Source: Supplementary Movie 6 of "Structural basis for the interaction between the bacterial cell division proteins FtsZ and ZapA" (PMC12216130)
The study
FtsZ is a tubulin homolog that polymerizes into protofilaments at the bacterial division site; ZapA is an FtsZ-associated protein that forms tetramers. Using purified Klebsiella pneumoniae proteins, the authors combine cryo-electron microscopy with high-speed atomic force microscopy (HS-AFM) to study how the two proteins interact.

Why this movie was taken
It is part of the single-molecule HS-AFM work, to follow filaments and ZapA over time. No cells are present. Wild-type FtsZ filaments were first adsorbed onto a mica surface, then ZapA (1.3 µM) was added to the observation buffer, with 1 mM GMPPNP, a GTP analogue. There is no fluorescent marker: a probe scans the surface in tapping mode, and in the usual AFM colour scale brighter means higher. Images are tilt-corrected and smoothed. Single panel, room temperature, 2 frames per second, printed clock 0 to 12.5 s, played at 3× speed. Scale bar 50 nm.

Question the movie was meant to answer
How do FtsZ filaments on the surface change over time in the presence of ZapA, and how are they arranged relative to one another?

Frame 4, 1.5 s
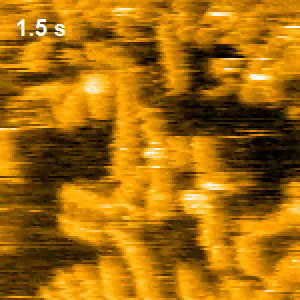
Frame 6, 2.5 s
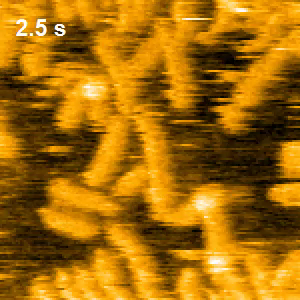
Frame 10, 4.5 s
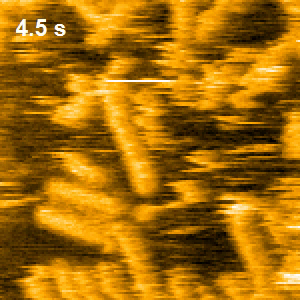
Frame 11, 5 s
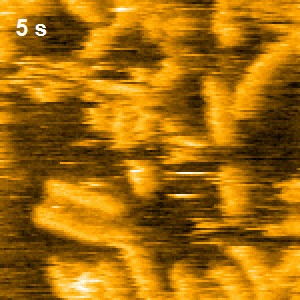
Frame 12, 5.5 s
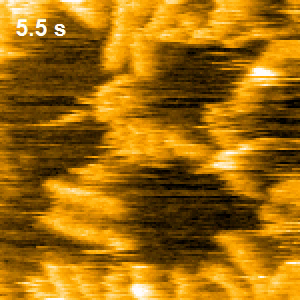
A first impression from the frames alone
A side-by-side pair holds its spacing for 11 s and tilts almost as one body. Seen: two short filaments keep roughly 20 nm between axes from 1.5 to 12.5 s, while lone filaments nearby appear, move or vanish within 0.5 s. The pair changes tilt and end contacts but stays in place, apart from losing parallelism briefly at 6 s. Known: ZapA tetramers can bridge filaments. Inference: several short-lived links may act together, and two coupled filaments may also stick to mica better than one. Surface anchoring of each filament remains the main rival.

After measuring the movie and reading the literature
A filament pair stays spaced for 11 s
One pair of short bacterial division filaments, which the authors already show as a ladder forming through the linker protein ZapA, keeps a spacing of about 21 nm in all of the last 23 frames (11 s), with raised material between them, but shared tilting and the role of ZapA in its lifetime are not shown.

The decisive control is missing: no movie shows isolated pairs at this scale without ZapA or with FtsZ that cannot bind it. What follows is about one pair.

Two short FtsZ filaments come to lie side by side at 1.5 s and remain until the movie ends, 23 of 23 frames. Their axes stay 21.2 ± 0.8 nm apart, between 19.8 and 23.0 nm; two further estimators agree to about 1 nm. One native pixel is 1.35 nm. This part of the observation is real.

'Almost as one body' is not established. The members shift together (r about 0.8), but without a fixed landmark scanner drift may contribute. Their tilts correlate only when fitted jointly (0.63); other estimators give 0.28, -0.08, -0.24 and -0.11. Artificial rigid tilts of 1-2 degrees went undetected, so the test is too weak to exclude small shared tilts. Some lone filaments last 2 s or more, and a nearby raft is as persistent.

The floor between the filaments is raised to 59-79% of ridge height in all 23 frames. I first took this as strong evidence of linkage; a less selective control weakened it. Elsewhere in the movie 45 of 135 comparable gaps are as full, 8 of 59 at the pair's orientation. Without ZapA, 63 of 560 clean gaps are as full. Gaps of this width also last up to 22 consecutive frames, 11 s, without ZapA, inside arrays, though empty. What the pair combines, a filled gap held for 23 frames, was found in 0 of 92 places without ZapA, with a different tip and crowding. Four rung-like peaks appear in one frame of 23.

Bridging by ZapA remains the best reading (about 0.7), with mica anchoring as a real contributor. That brief links act together, or that pairing improves adhesion, is untested: no link is seen to come or go.

The source paper already presents what is recognisably this pair: Fig. 5j shows it forming, with rungs drawn in, and the text calls it ladder growth. Fig. 5a-d and Suppl. Fig. 13 show similar ladders. I found no measurement of its later spacing or lifetime. The nearest other paper I opened, PMC6917738, reports that transient ZapA binding makes FtsZ networks more persistent. What is left is a set of numbers for one known ladder: modest interest.

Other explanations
1) Separate anchoring of each filament to mica with coincidental spacing (~0.2 as sole cause; probably contributes anyway). For: ~20 nm gaps last up to 22 frames without ZapA, in arrays; raft as persistent as the pair; no shared tilt shown. Against: filled groove over the full 11 s (0 of 92 without ZapA).
2) Filled groove from tip broadening, poor feedback or unresolved material other than ZapA (~0.2 for the groove). For: 45 of 135 other gaps in this movie are as full, some of them smeared or crowded regions; asymmetric flanks. Against: same-orientation gaps are full in only 8 of 59.
3) Shared translation is scanner drift (~0.35 for that motion). For: no fixed landmark; top-left window r=0.38, p=0.08. Against: other windows -0.05 to 0.29, though these hold moving filaments.
4) Apparent co-tilt from joint fitting or end contacts: likely (17 vs 19, 28).
5) One folded filament (~0.03): left ends look joined in a few frames; groove is open in the median image.

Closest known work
PMC12216130 (source; opened passages): same pair, same bridging interpretation, formation and growth; stops at figure 3.5 s and gives no spacing or lifetime for it. PMC6917738 (nearest other paper, opened passages): transient, cooperative ZapA binding makes FtsZ bundle networks more persistent; same principle at micrometre scale, on membranes, with treadmilling. Left as new: the numbers for one pair (spacing and raised groove over 11 s). PMC7914567 (search summary only): HS-AFM of S. aureus FtsZ growth and dissociation. PMC12754632 (search summary only): ZapA aligns FtsZ filaments in parallel.

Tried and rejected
Joint capsule fit for co-tilt (r): not independent. Single-ridge fits: failed in frames 4-5. Centroid tilt: gain 0.48, blind to 1-2 deg; empirical-profile fit: gain 0.82-0.90, still blind to 1-2 deg. Average rung periodicity: none. Spacing histograms across movies: near 20 nm almost everywhere, including F2A, limited by pixels. First groove contrast with strict gap selection: overstated; replaced by counts with a detector that finds the pair in 23 of 23 frames and a hidden-ridge filter in Movie 3 (this filter was not run on the main movie). Movie 3 cells seeming to hold gaps in 13 of 13 sampled frames fell to runs of at most 22 of 37 frames after that filter.

